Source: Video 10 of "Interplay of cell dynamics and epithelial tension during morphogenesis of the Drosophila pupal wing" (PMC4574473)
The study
The authors image the wing epithelium of living Drosophila pupae, track its cells, perturb its mechanics by laser or mutation, and build a continuum mechanical model relating tissue stress, cell shape and cell rearrangement to wing shape.

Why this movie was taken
It overlays model output on a time-lapse of an unperturbed wild-type wing. E-Cadherin:GFP marks cell outlines (greyscale), in projections of the dorsal cell layer. Shading separates the hinge (magenta, left, proximal) from the wing blade (green, right, distal); this colour reading is inferred from the paper's other figures. The purple and green rectangles are calculated, not observed: each stands for the average area and aspect ratio of hinge or blade, not its outline. Hinge area is imposed from measurements; model parameters were fitted to data. Proximal-distal axis horizontal, anterior up. Wings in the study were imaged at 25°C, about every 5 min, roughly 16 to 32 h after puparium formation; this file's exact times and scale are not printed.

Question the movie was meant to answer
How do the size and proportions of hinge and blade change over time, and how well do the calculated rectangles follow them?

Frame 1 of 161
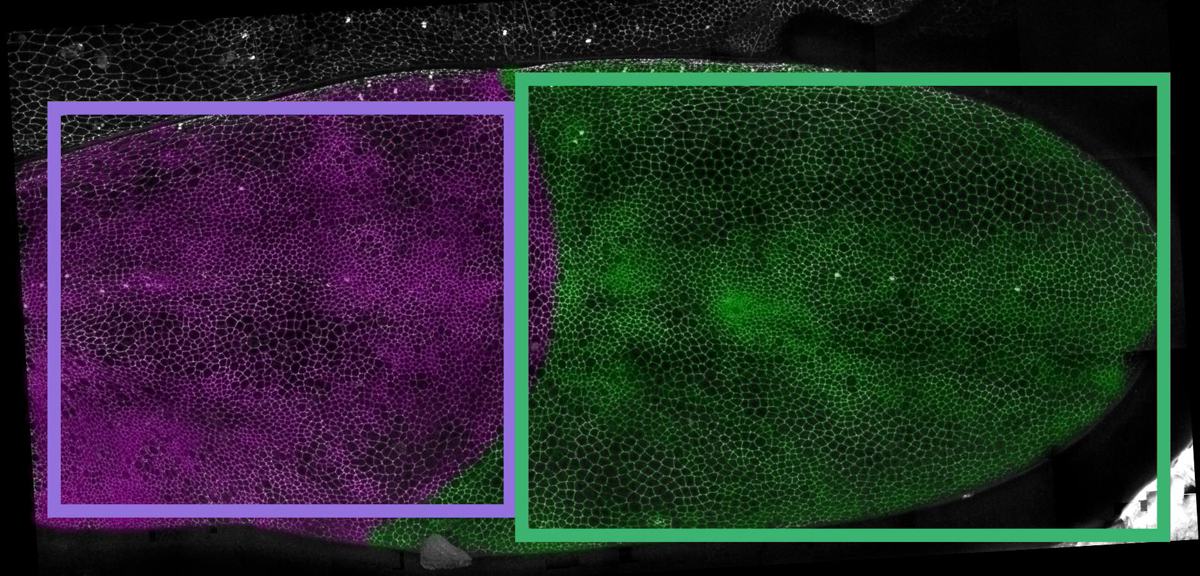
The pupal wing is a flattened sac of two epithelial layers, and here we look down on the dorsal one. E-Cadherin:GFP marks the adherens junctions that join the cells near their apical surfaces, where actomyosin generates tension and neighbours pull on one another. From other work on this wing, hinge cells constrict and pull on the blade, while the extracellular matrix protein Dumpy tethers the blade margin to the overlying cuticle. Pulled against that anchor, the blade comes under proximal-distal tension and lengthens and narrows through cell elongation, neighbour exchange, division and extrusion. The movie asks whether a model of these stresses and cell behaviours can reproduce the changing proportions, with hinge area supplied from measurements.

At the start, the wing is still broad. The hinge is a large region, with a calculated rectangle only slightly longer than wide; the blade's is about 1.4 times as long as wide. Junctions form a continuous network of polygons, with no strong common elongation evident at this scale. Apical areas already differ: patches of wide hinge cells lie among tightly packed ones, and anterior blade cells look larger than many central ones. Probably this reflects regional differences in cell fate or contractility, but one frame cannot show whether constriction has begun.

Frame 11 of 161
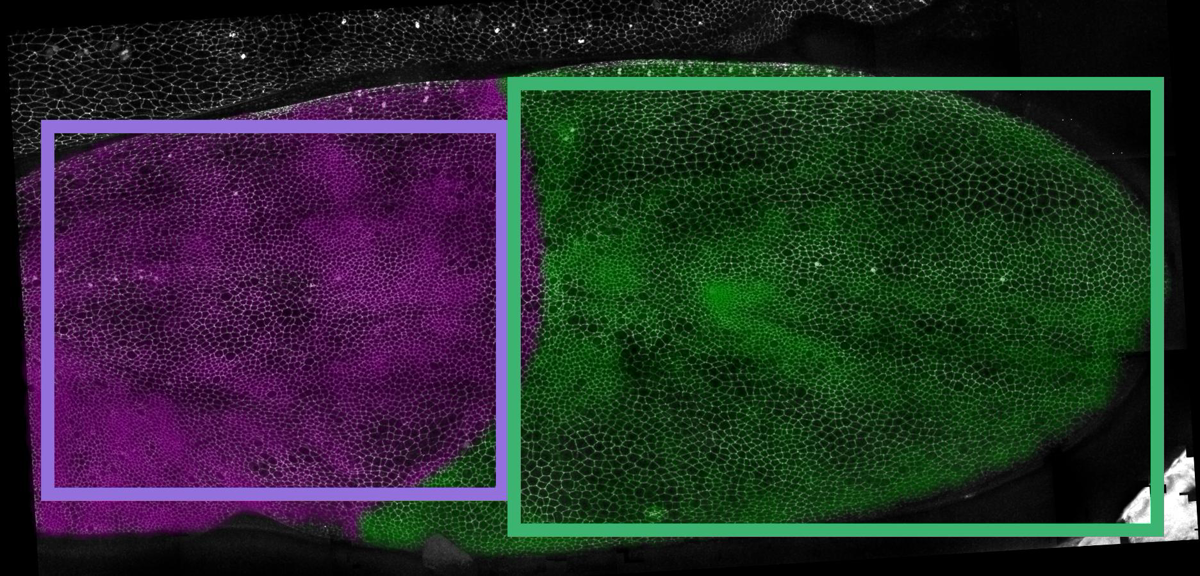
Over roughly 50 minutes (if each frame is 5 minutes), the hinge contracts and blade cells begin to respond before the blade's overall shape changes much. The imposed hinge area falls by about a tenth at a fairly even rate, almost entirely in anterior-posterior width, taking the hinge aspect ratio from about 1.1 to 1.2. The tissue agrees in direction: its anterior and posterior margins draw inward, and typical hinge apices near the blade shrink by nearly a fifth.

Apical constriction probably contributes, but so could division, because each daughter has a smaller apex. Division alone need not shrink the tissue, so the loss of total area favours constriction, perhaps with some extrusion. In the blade, enlarged, rounded outlines that look mitotic are scattered among cells whose number rises faster than the tissue lengthens, so division is active there.

The blade's calculated aspect ratio rises only from about 1.41 to 1.44, but its cells are already lengthening along the proximal-distal axis, most clearly anteriorly, where a typical cell goes from about 1.4 to 1.5 times as long as wide. Hinge cells beside the boundary move proximally about as far as the blade, mid-hinge cells much less. That gradient shows the distal hinge shortening and pulling the blade, rather than drift of the whole wing.

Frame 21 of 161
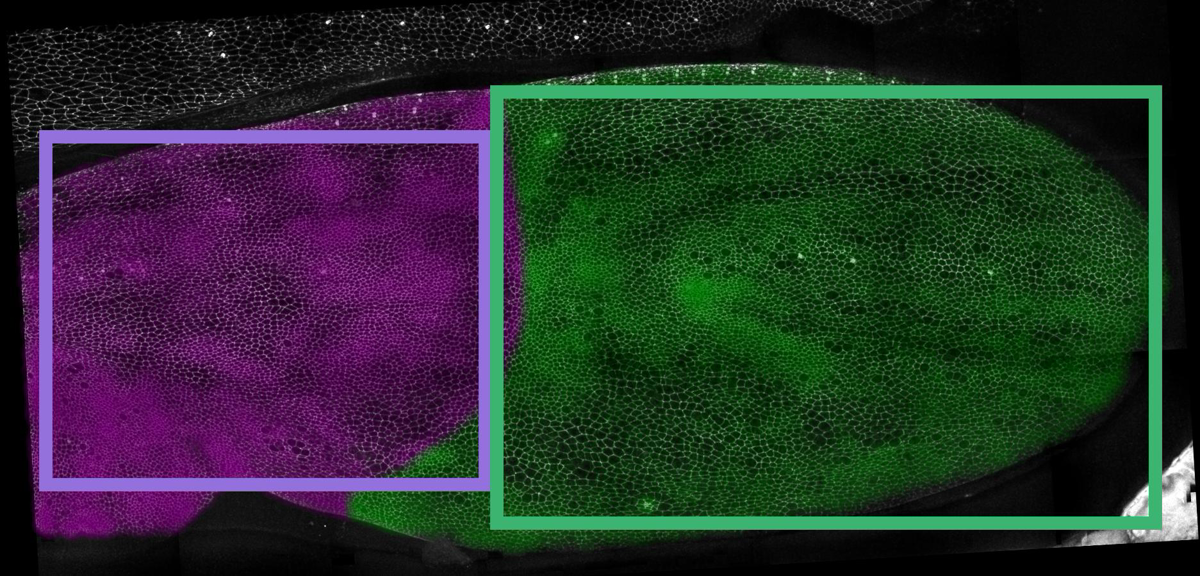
The hinge keeps contracting, and the blade now yields visibly to its pull. The posterior hinge margin draws inward, deepening the notch beside the blade, while wide-celled hinge patches shrink into a finer mesh. This fits continuing apical constriction, with division possibly contributing to the smaller apices.

The hinge–blade boundary moves proximally while the wing tip stays nearly still. Blade sensilla near the middle travel further than the one closer to the tip, and the boundary moves more than a mid-hinge landmark. The hinge therefore shortens as the blade stretches, probably against Dumpy-dependent anchorage at the margin.

The imposed hinge area drops by another 8% or so. The calculated blade aspect ratio rises from about 1.44 to 1.53 at nearly constant area; the real blade narrows in the same direction but somewhat less than the rectangle. Blade cells stretch along the same axis: typical cells reach about 1.7 times as long as wide anteriorly and nearly 1.5 between the distal sensilla. Enlarged, rounded cells last two or three frames and are then replaced by smaller apices, as expected of mitosis.

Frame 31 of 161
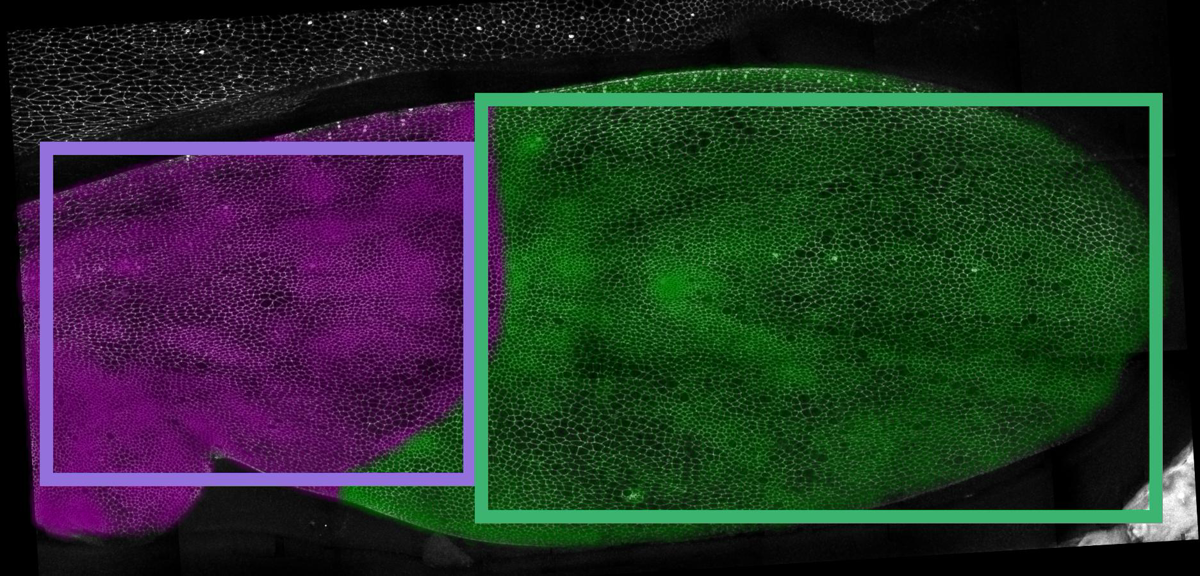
The hinge keeps contracting at a steady pace and the blade goes on yielding, mainly by stretching its cells. The imposed hinge area falls by roughly another 8%, now with its length and width shrinking almost in proportion. Constriction is strongest around the posterior notch, which cuts steadily deeper between hinge and blade; the wide-celled central hinge patch also becomes finer-meshed.

The blade's calculated aspect ratio rises from about 1.53 to 1.62 at nearly constant area, with the rectangle narrowing by just over 3%; the real blade narrows by only about 1%. Typical cells are now about 1.8 times as long as wide anteriorly and 1.5 in the distal blade. The few neighbour exchanges that can be followed there run against this extension: anterior-posterior neighbours part and proximal-distal neighbours meet, as reported for early stages in other wings (PMC10843330, PMC7617321).

The wing tip still barely moves, as expected of tissue held by Dumpy, although the frames do not show the attachment. Mid-blade sensilla move proximally about as far as the hinge–blade boundary or further, and the sensillum nearer the tip moves less. The stretch therefore lies mostly in the distal half, while the proximal blade is largely carried along. Rounded cells remain scattered and cell number still climbs, so division continues.

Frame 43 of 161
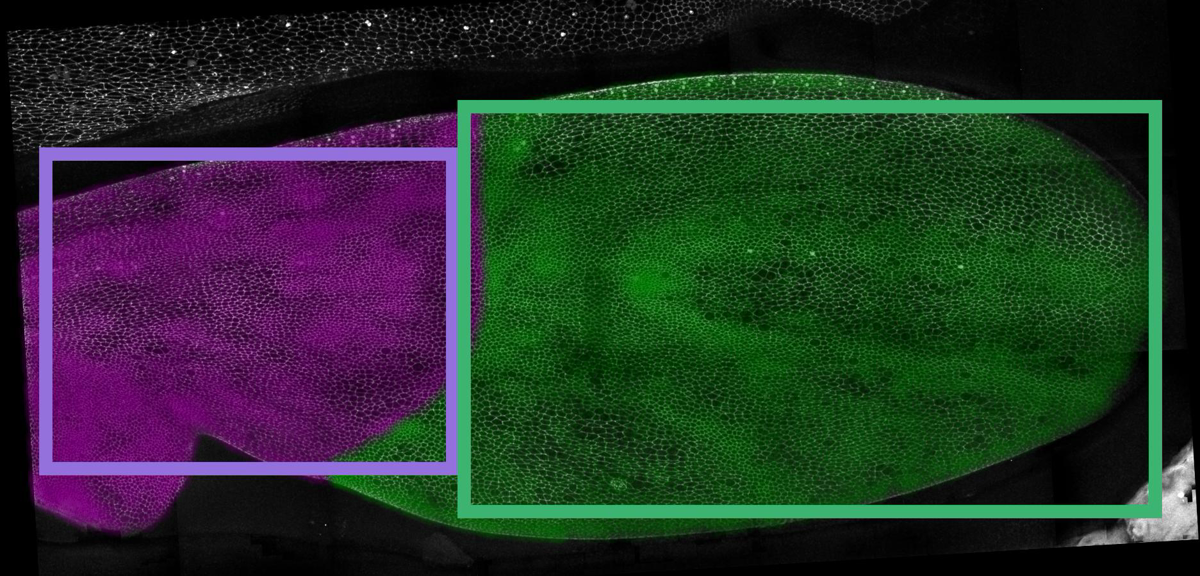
The hinge keeps contracting and drawing the blade proximally, at about the same pace as before. The imposed hinge area falls by roughly another 9%, with both dimensions shrinking almost equally. The notch moves anteriorly and proximally and opens as the posterior hinge draws back from it, and the wide-celled central and posterior-distal hinge patches shrink.

The blade converges and extends: its real width falls by 2% or a little more, close to the model's 3%, and the calculated aspect ratio rises from about 1.62 to 1.71 with area nearly constant. Mid-blade sensilla again move slightly more than the boundary, and the distal sensillum about half as far, so stretch remains concentrated distally. The tip lies near the rectangle's edge, so slight yielding of its probable Dumpy anchorage cannot be excluded.

Blade cells are now plainly drawn out along the proximal-distal axis, typically about 1.9 times as long as wide anteriorly and 1.6 in the distal blade. Their elongation has risen about as much as the blade's own, so stretched cells can account for most of the new shape. Rounded outlines are roughly half as frequent as ten frames ago, suggesting divisions are subsiding. The mesh is finer, and bands of small apices stand out beside wider-celled regions, perhaps prospective veins and interveins.

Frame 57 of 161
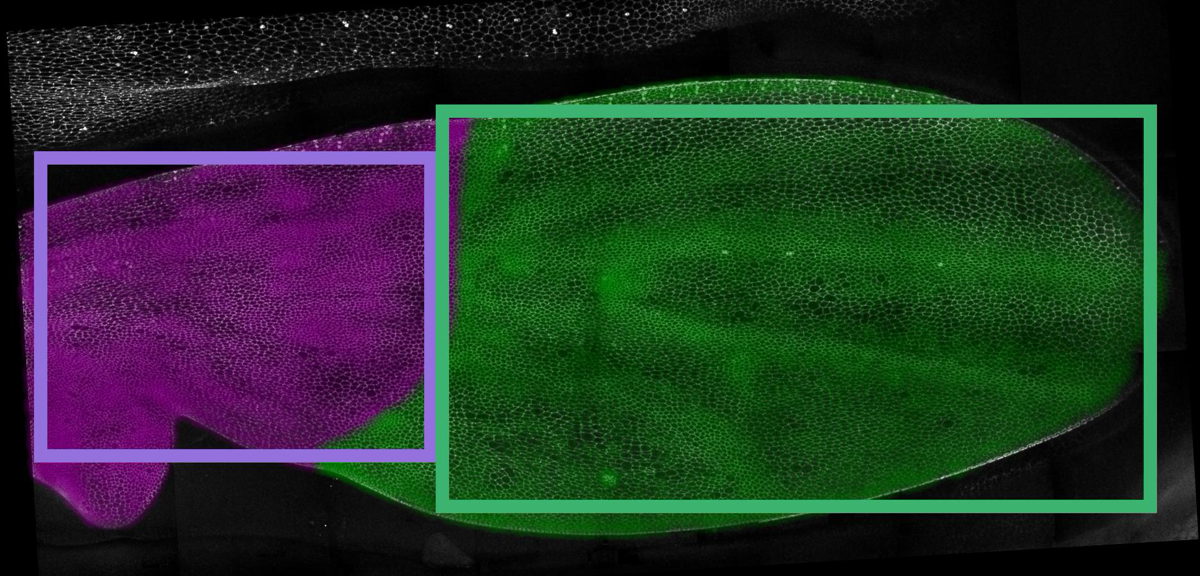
The hinge continues to contract steadily, and the blade keeps converging and extending as its cells approach their most stretched state. Over 14 frames the imposed hinge area falls by about 9%. The posterior notch moves further anteriorly and proximally, and the wide-celled central and distal-posterior hinge patches shrink without disappearing, suggesting apical constriction spread across the hinge.

The blade narrows by roughly 1.5–2%, a little less than the model, while its calculated aspect ratio rises from about 1.71 to 1.79 at nearly constant area. The distal sensillum now travels almost as far as the mid-blade pair, so extension along this row has shifted toward the tip. The tip does not retract visibly, and some blade tissue now lies beyond the rectangle. This favours continued anchorage over the slight yielding I allowed earlier.

Cell elongation now gains only slowly, with typical anterior cells about 1.9 times as long as wide. Neighbour exchanges in the distal blade no longer oppose the extension and begin to favour it. Rounded cells become rare, though cell number still edges upward. Fine-meshed bands sharpen, one along the sensilla; these are probably veins L3 and L4 flanking intervein cells.

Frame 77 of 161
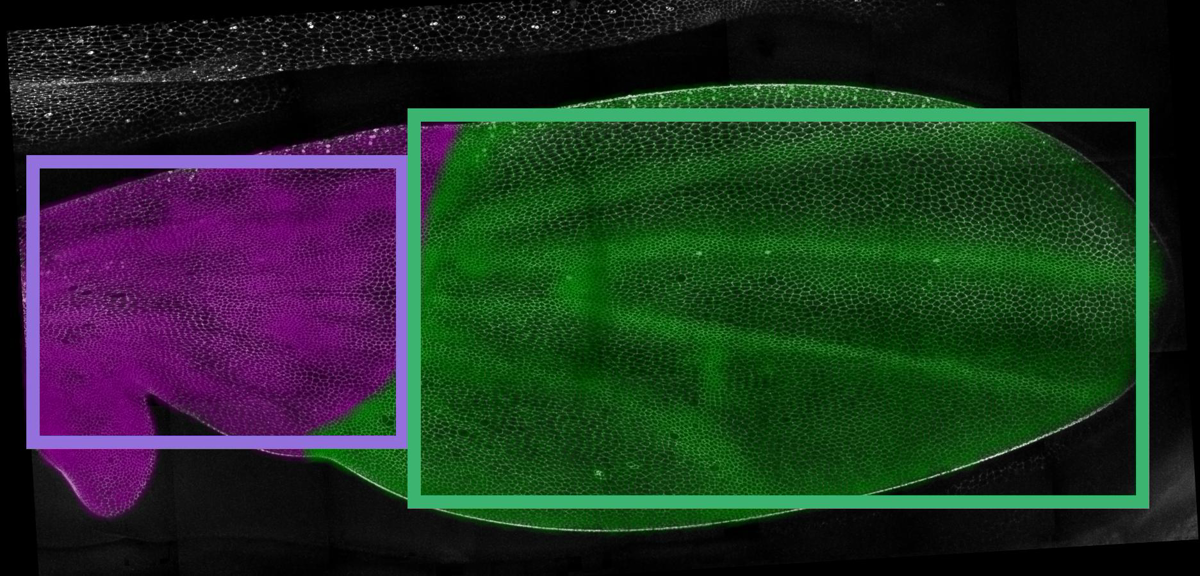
The hinge is still contracting, though slightly more slowly per frame, while the blade changes how it extends: cells stop stretching distally and begin to change neighbours. Imposed hinge area falls by about 11% over 20 frames, with both dimensions shrinking in proportion as the posterior notch advances anteriorly and proximally.

The blade narrows by about 2%, matching the model, while its calculated aspect ratio rises from about 1.79 to 1.88 at nearly constant area. Anterior and tip cells start to round up, typical anterior cells going from about 1.9 to 1.7 times as long as wide, while cells between the hinge and the probable anterior crossvein lengthen. Neighbour exchanges in the distal blade are now clearly oriented: proximal-distal neighbours part and anterior-posterior neighbours meet, which extends the tissue.

The mid-blade sensilla move proximally, more slowly later, but the distal one hardly moves, so stretch lies between them again. The hinge–blade boundary moves much further mid-wing than near the anterior margin; uneven hinge contraction or extra resistance anteriorly could explain it.

Prospective veins sharpen, including a short band between L4 and L5, probably the posterior crossvein. Blade cell number levels off and rounded cells are rare, so division is nearly over.

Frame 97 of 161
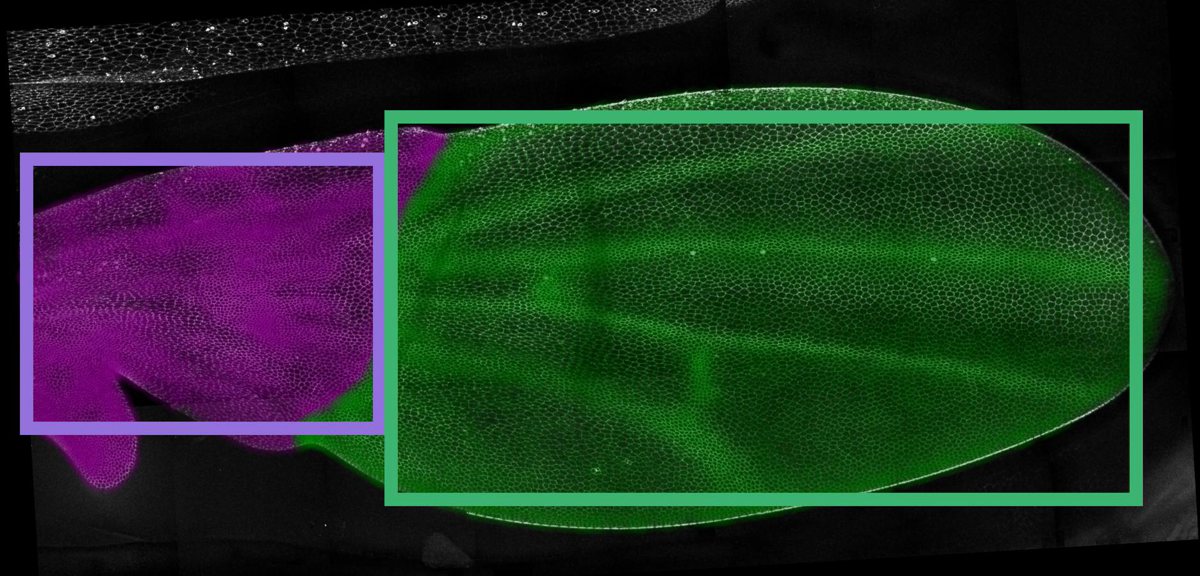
The hinge keeps contracting at a slightly slower pace, and the blade's extension shifts toward its proximal part. The imposed hinge area falls by about 8% over these 20 frames, again in both dimensions. Its posterior notch advances anteriorly and proximally, the lobe behind it narrows and retracts, and central hinge cells pack more tightly, while larger apices persist beside the blade.

The sensillum beside the probable anterior crossvein moves proximally over three times as far as the next one along L3, widening their separation by about 13%. The three more distal sensilla scarcely separate, so the stretch I placed distally now lies mainly proximally. Cell shapes split the same way: near the hinge typical cells go from about 1.6 to nearly 1.8 times as long as wide, while between the distal sensilla they round from about 1.6 to 1.4. Distal tissue keeps its length even as its cells relax, so something else must extend it; neighbour exchanges there, in which proximal-distal neighbours part, fit that role.

The blade narrows by just over 1%, as in the model. Its calculated aspect ratio rises from about 1.88 to 1.95 at nearly constant area, while the tip stays put, consistent with anchorage. Few rounded blade cells remain, making division an unlikely driver.

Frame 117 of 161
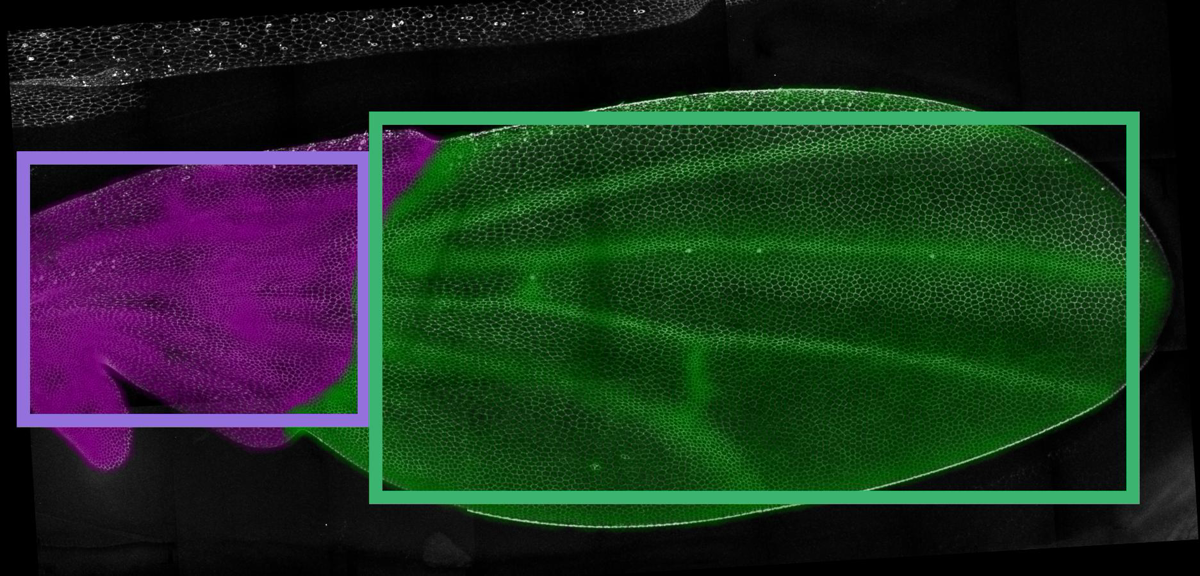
The hinge is now contracting distinctly more slowly, and blade extension slows with it, as expected if hinge contraction is its main driver. The imposed hinge area falls by about 6%, against about 8% over the previous 20 frames. The posterior notch still advances anteriorly and proximally, and the lobe behind it retracts, while wide apices persist beside the blade, so constriction remains uneven.

Blade stretch stays proximal: the sensillum near the probable anterior crossvein moves proximally over three times as far as the next along L3, widening their gap by another 7%. The more distal sensilla and tip barely move. Near the posterior margin, paired landmarks also move little, suggesting local resistance.

The calculated blade aspect ratio rises from about 1.95 to 2.0 at nearly constant area; the real blade narrows by about 1%. Cells in the middle and distal blade keep rounding up, while those beside the hinge stay at their longest. Neighbour exchanges in the distal blade become fewer but still tend to extend it. Published cell tracking of this wing shows the same pairing, with exchange sustaining extension while cell elongation relaxes (PMC10843330).

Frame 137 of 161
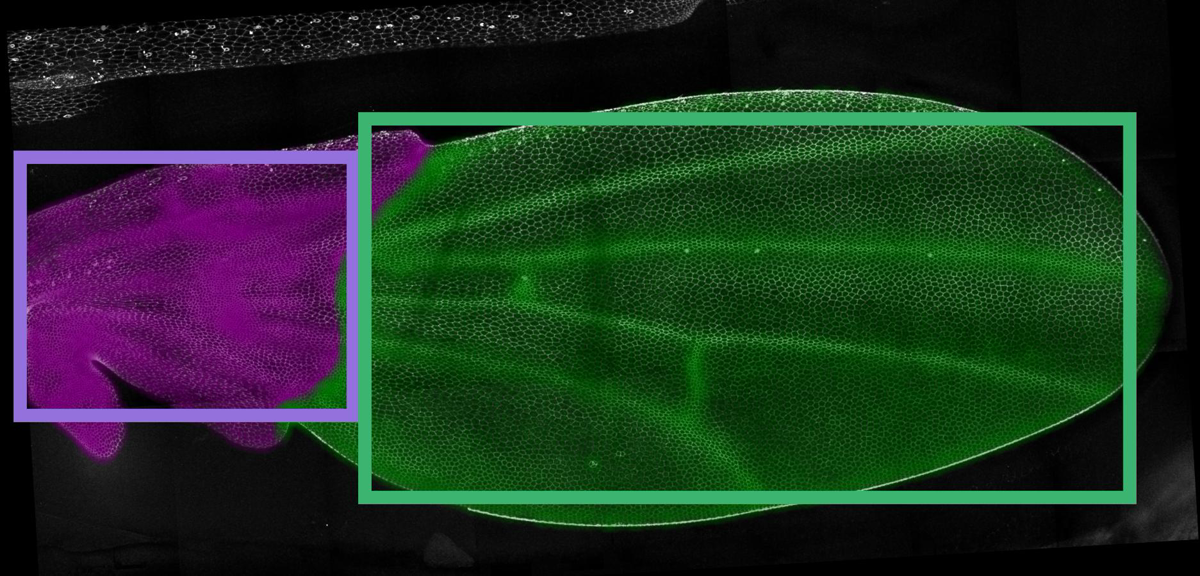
The hinge's contraction is running down, and blade extension is fading with it. The imposed hinge area falls by 3–4% over these 20 frames, against about 6% before. The notch, the densely packed central hinge and the mid-wing boundary all move proximally by broadly similar amounts, so the distal hinge now travels almost as a block. Its wide apices beside the blade persist, which places most of the remaining shortening nearer the body, perhaps partly outside the field.

The blade's calculated aspect ratio rises only from about 2.0 to 2.02 at nearly constant area, and its real width falls by about half a percent or less. Stretch stays proximal: the sensillum near the anterior crossvein still moves away from the next along L3, widening their gap by about 3%, while the more distal sensilla and tip nearly hold still. Distal cells have settled at about 1.3 times as long as wide, and their few remaining neighbour exchanges no longer clearly extend the tissue. Distal tissue has therefore nearly stopped deforming along this row, either because little tension reaches it or because it resists more; the frames cannot separate these. Only cells beside the hinge remain strongly drawn out.

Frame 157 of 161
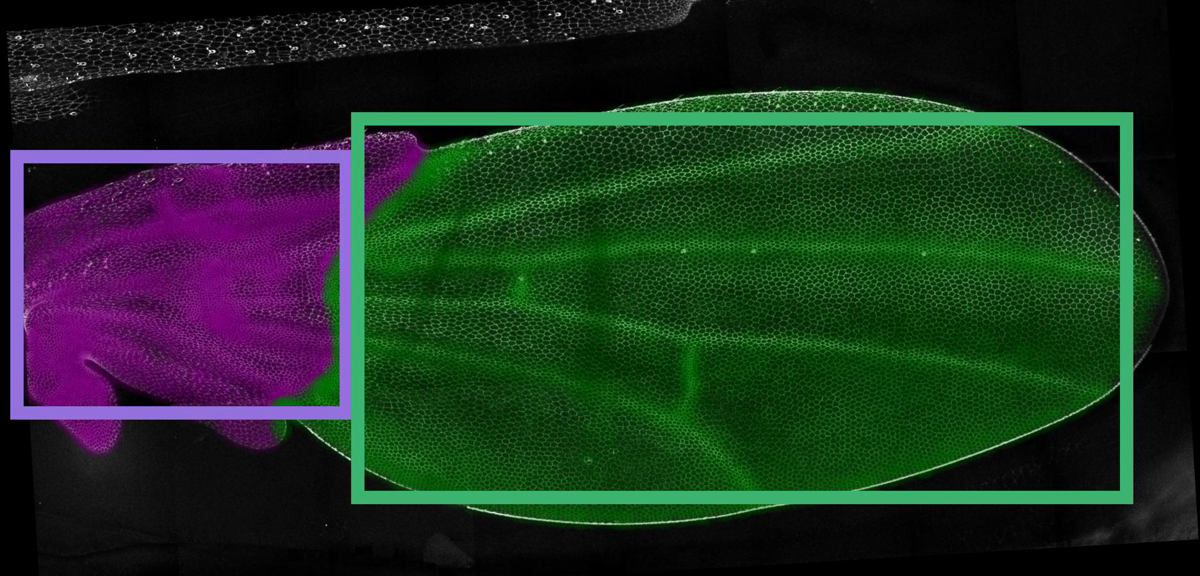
The wing is settling near its final proportions. The imposed hinge area falls by only about 2%, bringing the cumulative loss to just over half, and the blade's calculated aspect ratio stays near 2.03 with little or no further narrowing of the real margins.

The notch and mid-wing boundary still creep proximally. The sensillum near the anterior crossvein no longer separates measurably from the next along L3, so any residual stretch is now confined to the proximal strip between it and the hinge, where cells remain elongated. Wide hinge apices persist beside the blade, so constriction is ending without making the hinge uniform.

The distal sensilla shift proximally by somewhat under 1% of blade length, and the tip slightly less. Debris beside the wing stays put, so this is not image drift: the distal end seems to give a little, and the two outer L3 sensilla draw about 1–2% closer. Slight yielding of the probable Dumpy anchorage would explain it, but is not shown.

The blade does not spring back as contraction fades. Its distal cells have already relaxed while the tissue stays long, so neighbour exchange has probably made that shape lasting; continuing hinge tension could still hold the stretched proximal cells.

